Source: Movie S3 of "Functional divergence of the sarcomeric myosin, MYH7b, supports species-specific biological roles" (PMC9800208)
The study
The authors make recombinant motor domains (subfragment 1, S1) of human MYH7b, python MYH7b and, for comparison, human β-cardiac myosin (β-MyHC), and measure their motor properties with biochemical and biophysical assays.

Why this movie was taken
It is the python MYH7b S1 example of an unloaded in vitro motility assay; companion movies show the two human myosins. There are no cells. The motor, cloned from Burmese python skeletal muscle and made in mouse C2C12 myotubes (so carrying mouse light chains), is fixed to a coverslip by its C-terminal tag and is not visible. The white lines are rabbit skeletal actin filaments labelled with rhodamine-phalloidin, in buffer with 3 mM ATP and methylcellulose at 25 °C. Inactive myosin heads were spun out beforehand. Single panel, fluorescence, 100x oil objective, 1 frame per second for 30 s; clock at top left, played at 7x. Scale bar 10 µm.

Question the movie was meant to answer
Do actin filaments move on a surface coated with python MYH7b S1, and if so, how and at what speed?

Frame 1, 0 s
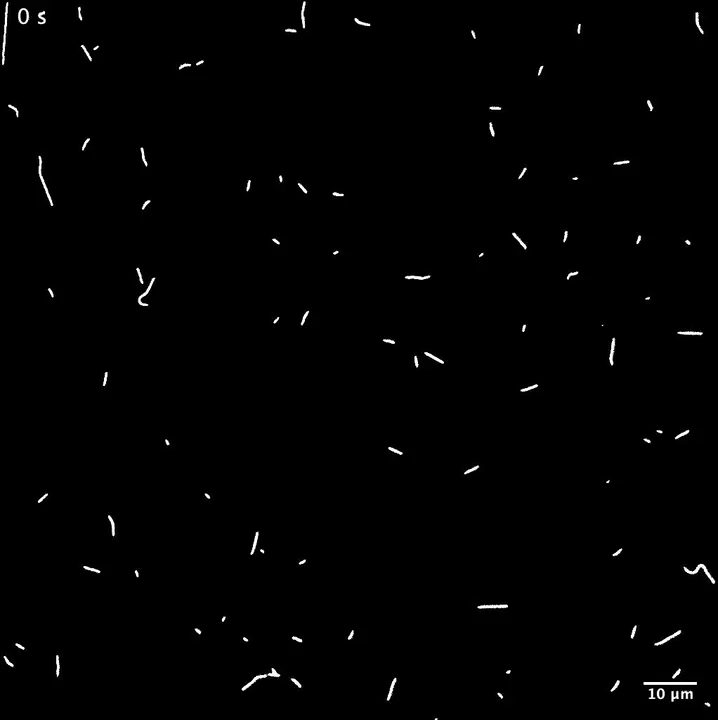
This is a muscle motor stripped to its essentials: python MYH7b heads, unseen and anchored by their C-terminal tags, facing rhodamine-phalloidin actin filaments in buffer with 3 mM ATP. In other muscle myosins, ATP binding releases the head from actin, hydrolysis re-primes its lever arm, and rebinding with phosphate release drives a nanometre-scale stroke; ADP release then opens the site for the next ATP. Because these heads are fixed, any strokes should slide the actin, pointed end leading. Without external load, speed is usually set by stroke size divided by the time each head stays strongly attached, so gliding here would probe that ratio.

At this moment the filaments lie separate and in focus along their lengths, so they are held close to the coated surface, either by myosin heads or by methylcellulose, which slows diffusion away. Most are about 1–5 µm long, with a few near 10 µm, and they point in all directions, so the surface imposes no common alignment. Most are nearly straight, as expected for stiff actin this short; a few are hooked or wavy, perhaps from motor forces or from how they landed. A single frame cannot show whether the motors are cycling, stalled or weakly bound.

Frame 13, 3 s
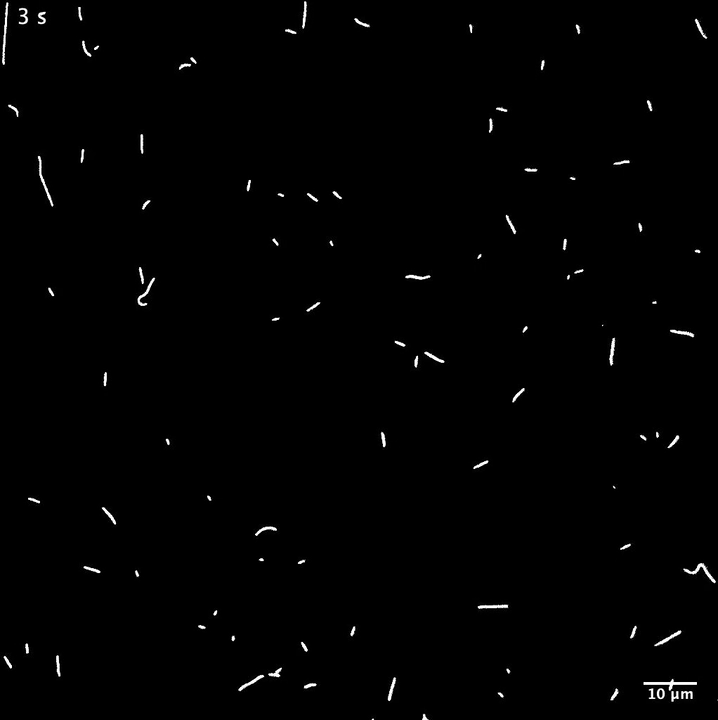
The python MYH7b heads are cycling and doing work: about half of the actin filaments now glide along their own axes. Movers typically shift their midpoints by 1.4–2.4 µm in 3 s, near 0.6 µm/s, and the fastest reach about 1.2 µm/s. Filaments travel in different directions, and curving ones keep a leading end while the tail follows its track, as in the filament that bends into an arc. That rules out flow or drift, and diffusion would not keep one end in front.

Activity is uneven. Over two in five filaments move less than 0.1 µm/s, including the kinked ~10 µm one and the wavy one, probably pinned by heads that cannot release actin or by nonspecific sticking; longer filaments would meet more such sites. One short filament near-stationary in the centre mainly changes its tilt, as if held at one point.

A hooked filament splits at its bend within the first second: the longer piece hops about 1 µm clear of a ~0.6 µm stub, then both stay put. The two lengths add up to the original, which fits a break made by active heads pulling against a held end, although two filaments touching end to end would look similar.

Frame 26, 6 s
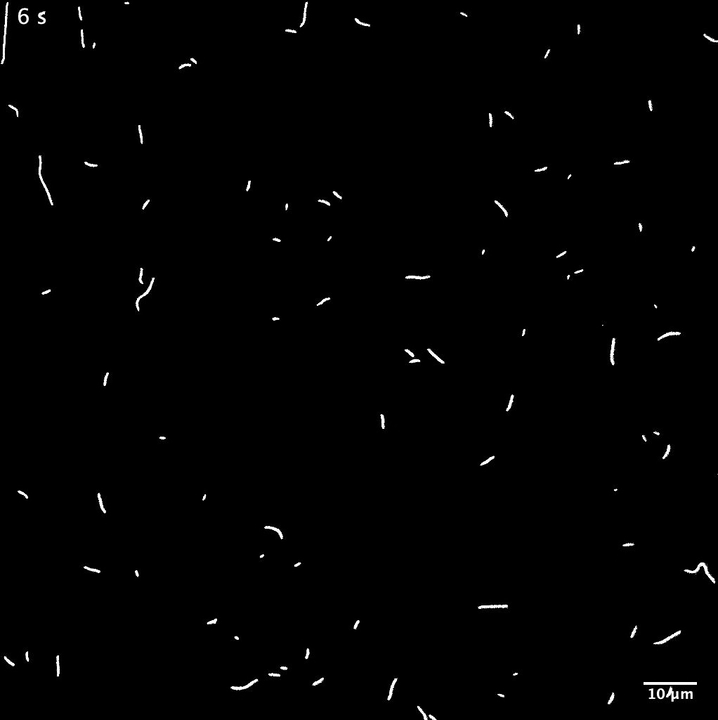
The python MYH7b heads keep propelling actin at a sustained pace: movers typically slide 1.3–2.4 µm in 3 s, again near 0.6 µm/s, and the fastest again reach about 1.2 µm/s. The clearest movers advance every second, as expected when several heads share a filament and some stay attached as others release; slower ones advance less regularly.

Steering differs with length. Longer movers follow gentle curves, including the arc-shaped one, whose tail retraces the bend. Several short filaments turn sharply; one goes from upright to almost crosswise within 2 s while gliding. Probably few heads hold a short filament, so its free tip wanders before the next head binds. The short central filament swings in place within a second, fitting a single-point pivot.

The pinned population persists, so it is not a brief pause. One held filament opens its hooked end between 4 and 5 s while its other end stays fixed, probably because an attachment let go and the stiff actin sprang straighter, though motors may have pulled it out.

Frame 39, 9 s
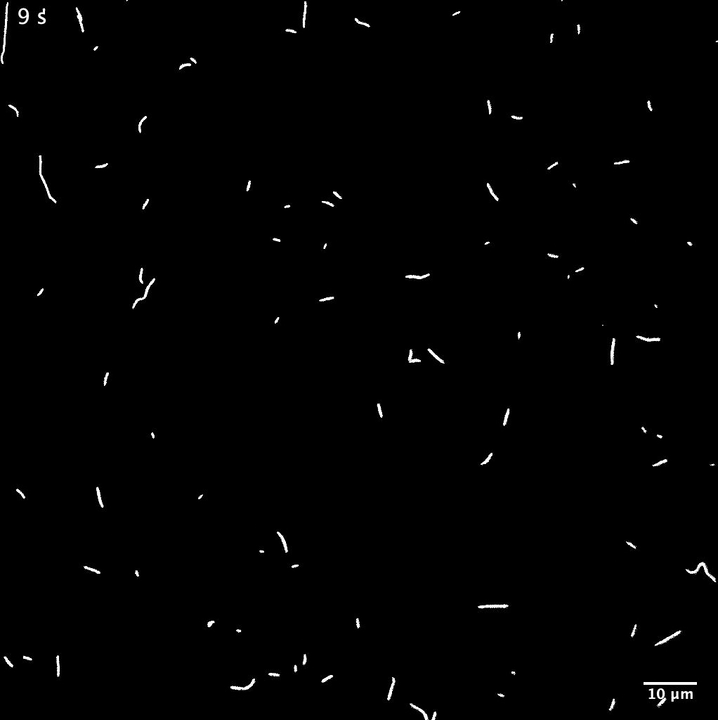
The python MYH7b heads keep actin gliding at a similar pace, so there is no sign that ATP is running short. Movers typically cover 1.2–2.2 µm in these 3 s, a little under 0.6 µm/s; the fastest, a roughly 4 µm filament right of centre, slides about 1.3 µm/s, similarly in each second, slightly above the fastest seen before. Its front first pointed slightly down and now tilts up, so its route is probably set by where the tip next meets a head.

The arc-shaped filament has slid out of its bend and is nearly straight, showing that the curve belonged to its track rather than to a permanent deformation of the actin.

Held filaments remain in place but are not fully immobilised. The kinked long filament's lower end shifts, and a straight held filament near the centre flexes at one end. Probably these are local attachments with loose ends moved by thermal motion or by passing strokes; the frames cannot separate the two.

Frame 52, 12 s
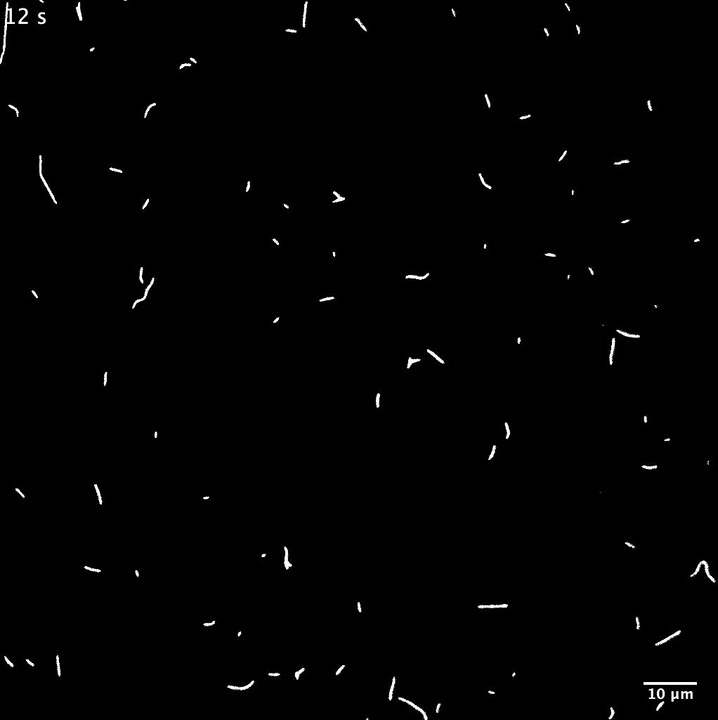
The python MYH7b heads still drive gliding at the same pace, typically 0.5–0.6 µm/s. The fast ~4 µm filament advances each second and averages about 1.3 µm/s, while the faster quarter of movers exceed 0.8 µm/s. One ~2.5 µm filament that glided at the start now holds still, so a mobile filament can become held.

What stands out is how loosely the heads hold actin between contacts. A mover in the upper right half bends one way at 11 s and the opposite way at 12 s while still advancing. A filament below the fast one likewise changes its bend from second to second. So, unlike in the arc-shaped mover, a tail need not retrace the leading path. Probably heads grip at a few spaced points, leaving segments free to flex thermally or under uneven strokes.

Gliders also meet other filaments: in the upper middle, one slides up to a stationary neighbour and they form a V. Overlap alone does not show binding. The held population remains, including the straight ~5 µm filament low in the field, though the wavy filament at the right edge swings its loose arm around its fixed part.

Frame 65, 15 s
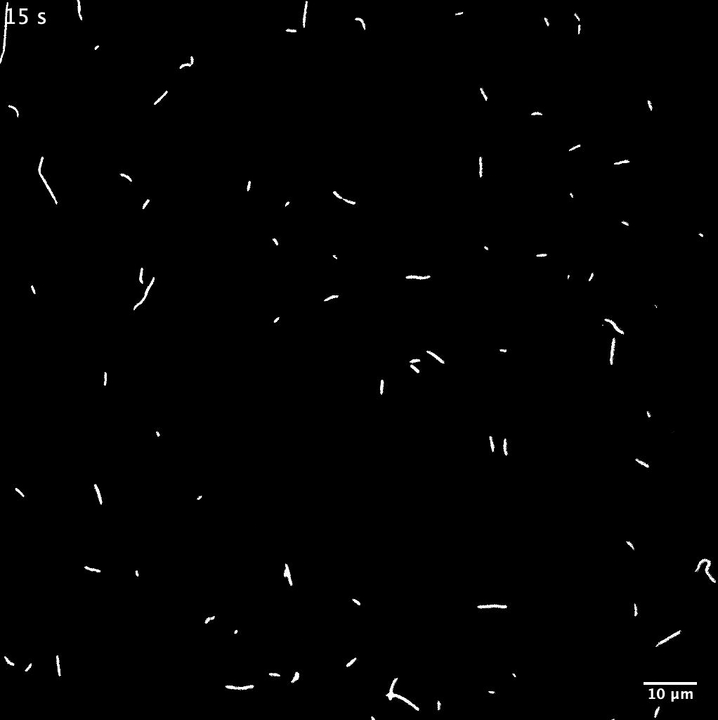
Nothing on the surface imposes a direction of gliding. Right of centre, two short filaments about 3 µm apart slide past each other in opposite directions, one covering about 3 µm and the other about half that, slowing in the last second. In other myosins each filament's own polarity sets its direction; polarity is not marked here, but the same rule would require the anchored python MYH7b heads to swivel enough to engage actin at either orientation.

Encounters need leave no lasting link. The V in the upper middle opens as its moving arm slides on past the held one, and another glider, low in the field, passes a short, slow fragment while covering about 3 µm. Near the centre, two filaments that met at about 7 s and had stayed in contact since come apart again, as separate as before.

Pace is unchanged: movers typically make 0.55 µm/s and the faster quarter about 0.9 or more, although the formerly fastest filament has eased to about 1 µm/s. Among held filaments, the long kinked one swings its upper arm, and the wavy one at the right edge has its loose arm drawn in toward a tightening bend while its other end stays fixed, so attachment still looks local.

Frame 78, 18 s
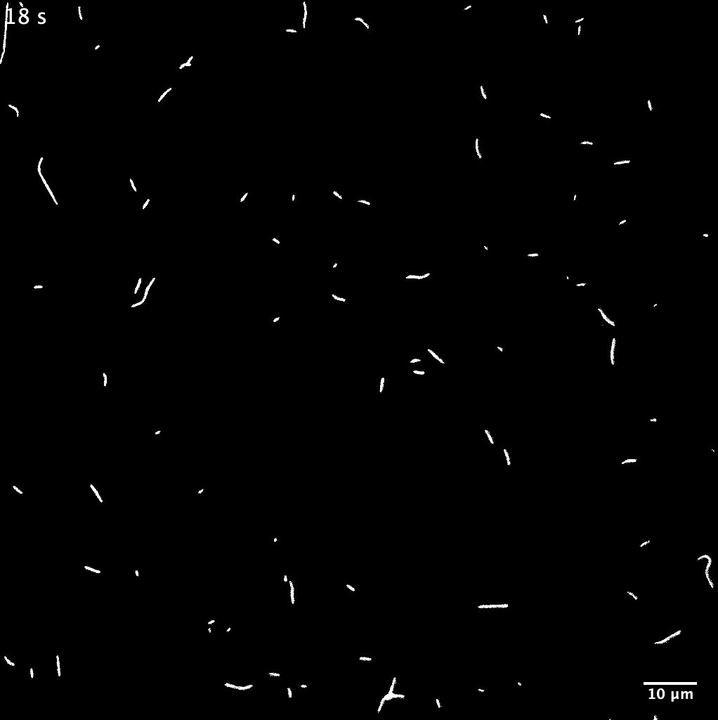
Held actin filaments can get in a glider's path without stopping it: the python MYH7b heads keep pulling through the crossing. Near the lower edge, a long filament that came in from outside the field slides across a straight held one of about 4 µm. Its trailing end advances about 3.5 µm in 3 s, while an arm emerges on the far side in a new direction. Probably the tip was deflected at the crossing or caught by differently placed heads. In the upper middle, the mover leaves its held neighbour completely, covering nearly 3 µm.

Filaments also switch between gliding and rest. In the upper left, a ~3 µm filament that had been making about 1 µm/s stops at about 16 s, whereas a short filament held beside the wavy one on the left starts to glide at 17 s. With ATP shared by all, this points to local attachments forming and letting go.

The oppositely directed pair keeps separating at about 0.5–0.6 µm/s, while several clear movers still make 0.8–1.2 µm/s. Low in the field, two gliders that had overlapped as one compact bright piece come apart. Among held filaments, the straight one above centre curls one tip while its body stays fixed, again consistent with partial attachment.

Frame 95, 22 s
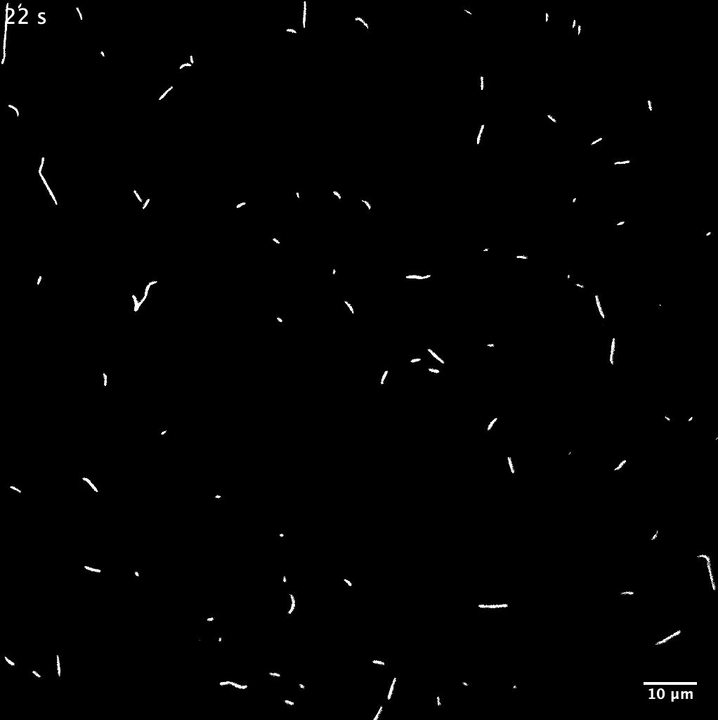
The python MYH7b heads still drive directed gliding, but more slowly in many filaments: movers typically make 0.36–0.6 µm/s in these 4 s, around 0.45, and the fastest about 0.8. The oppositely directed pair right of centre keeps separating, and the upper member swings its tilt as it advances. The ~3 µm filament in the upper left stays at rest. ATP exhaustion would probably slow all filaments together; local drag, fewer working heads or light damage are alternatives, and one short interval cannot establish a lasting decline.

Near the lower edge, the glider finishes its crossing by 21 s and slides on out of the field, while the ~4 µm held filament stays behind at its full length. So it passed over the held actin rather than breaking it. On the left, the short filament that had begun to move glides along its wavy held neighbour to that filament's lower end, forming a V; overlap alone does not show that they bind.

The straight filament low in the field remains fixed, while the hooked one at the right edge straightens its shaft with little travel, so its attachment is again partial.

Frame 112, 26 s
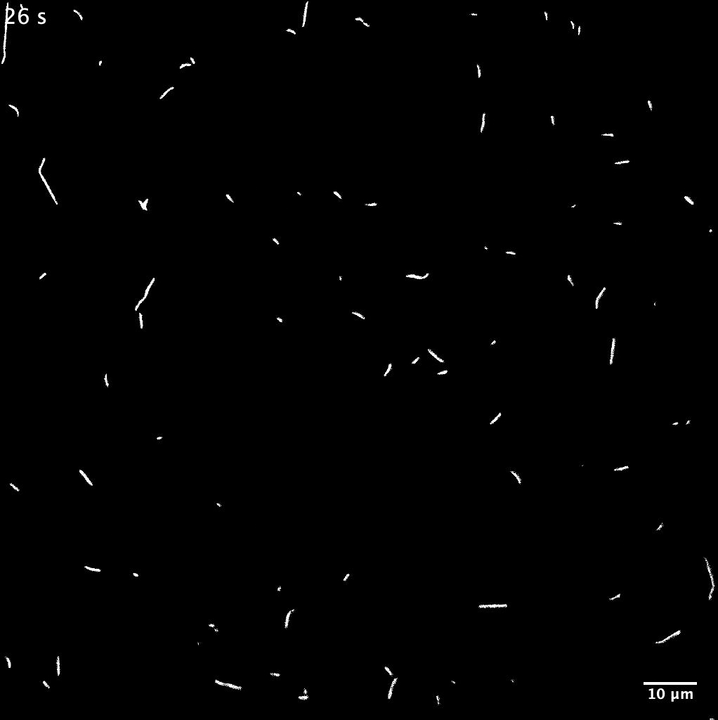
The python MYH7b heads keep actin gliding, but the slower pace now spans two intervals: movers typically make 0.33–0.58 µm/s, around 0.45. Part of this is individual filaments being held up. A ~3 µm mover in the upper right half stops at about 25 s, the one in the upper left is still at rest, and the fast ~4 µm filament bows into an arc at 23–25 s while advancing only about 0.4 µm/s, then straightens by 26 s, as if its front had been briefly caught.

On the left, the short filament crosses the lower end of the wavy held one: it overlaps it at 23–24 s, sticks out beyond it at 25 s and is clear by 26 s. Both keep their lengths, about 2.6 and 6 µm, so this is a glider passing a held filament, with no break. A little above, another short glider reaches a held fragment and stays overlapped with it, so crossings can also stall.

Near the right edge, a filament absent at 22 s shows as a short stub at 23 s and at about 2 µm by 24 s, then changes tilt with little travel. It has probably just landed from solution, one end first. The hooked filament below it draws in its bend as its lower end advances over 1 µm, so it is not wholly pinned.

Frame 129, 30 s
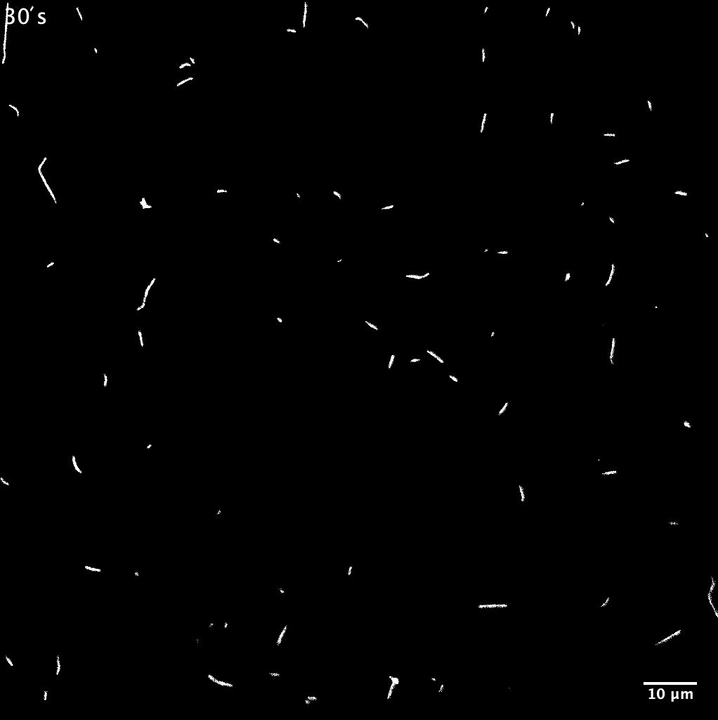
The python MYH7b heads are still turning over ATP and sliding actin when the recording ends. Movers typically cover 2.0–3.2 µm in these 4 s, about 0.6 µm/s, while the ~4 µm filament right of centre makes nearly 1.2 µm/s. The upper-left filament that had rested for about 10 s glides again at about 1 µm/s. Pace has recovered to its starting level, which progressive ATP loss or accumulating light damage would not do; local changes in drag or head engagement fit better.

Recovery is not shared by all. Two gliders in the upper right half that moved earlier now sit still, and on the left the short glider stays overlapped with the held fragment it ran into. By contrast, the one that crossed the wavy filament moves on at about 0.85 µm/s, leaving that filament in place.

At the right edge, the formerly held hooked filament now slides over 3 µm, retaining a bend, so its tether has probably released. The straight filament low in the field and the long kinked one stay in place. Gliding is thus sustained but uneven, with attachment reversible for some filaments and lasting for others.

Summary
Surface-fixed python MYH7b heads use ATP to stroke along actin. Because the heads cannot move, the filaments slide. At 0 s the filaments lie in all directions; by 3–6 s about half glide lengthwise with one end leading. The long movers follow curves, and short ones turn sharply, probably because few heads hold them. By 12 s, gliders flex between contacts. Around 15 s, two neighbours slide past each other in opposite directions, so the surface does not set direction; each filament's own polarity probably does. Gliders often pass over other filaments intact, as at the lower edge (14–21 s) and beside the wavy filament on the left (21–26 s).

Gliding lasts to 30 s but is uneven. In any few seconds about two in five filaments barely move, many still flexing. Filaments also switch: some stop, some resume, and the hooked one at the right edge slides off its site at 25–30 s. Typical speed dips from about 0.6 to 0.45 µm/s at 18–26 s and returns to 0.6 by 26–30 s. The same filaments followed early and late show no consistent slowing, so the dip does not look like a steady run-down.

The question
Yes, actin filaments move on python MYH7b S1, and the movie answers this clearly. Comparing 0, 6 and 15 s shows directed sliding along filament axes, in directions too varied for flow and too persistent for diffusion; 22 and 30 s show that it continues. Net speed of filaments that move is typically 0.45–0.65 µm/s, with the faster quarter often above 0.8 and a maximum near 1.3. Net displacement underestimates curved paths, and the value depends on how stalled filaments are treated. Measured the same way, the single companion movies give about 1.0–1.1 µm/s for human β-MyHC and 0.55–0.6 for human MYH7b; published tracking of human MYH7b gives 0.60 µm/s (PMC10141508). Python MYH7b therefore looks closer to human MYH7b, but one movie each cannot settle this, nor show which biochemical step limits speed.

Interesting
1. The longest filaments (about 4 µm or more) are mostly held or creeping, about two thirds to three quarters of them against about two in five of all filaments; the fast ~4 µm one and the long glider at the lower edge are exceptions. Long actin probably meets more heads that cannot release it, and in other preparations blocking such heads raises the moving fraction (PMC6494787). Yet in the β-MyHC movie the longest filaments nearly all move, so length alone is not enough. Moderately sure of the trend, less of the cause. Test: plot mobility against length while varying head density, and add unlabelled actin to block dead heads.

2. Single filaments stop and go: the ~3 µm upper-left mover glides at about 1 µm/s, rests from 16 to 26 s, then resumes at the same speed. The ~4 µm mover right of centre ranges from 0.4 to 1.3 µm/s. Attachments that form and release fit this better than light damage, which should not reverse. Sure of the variation, unsure of the cause. Test: repeat at different head densities and after blocking dead heads, and map where stops occur.

3. Gliders flex between contacts (11–12 s), and moving filaments under 1 µm have lower net speeds (about 0.35 µm/s) than those of 2–4 µm (about 0.6). Both suggest few heads engaged at once, from low duty ratio or low surface density; in skeletal myosin, sliding speeds up as more heads are available until it saturates (PMC8560993). Short filaments also wander more, which lowers net speed. A tentative reading. Test: find the minimum filament length and head density for continuous gliding, with β-MyHC alongside.

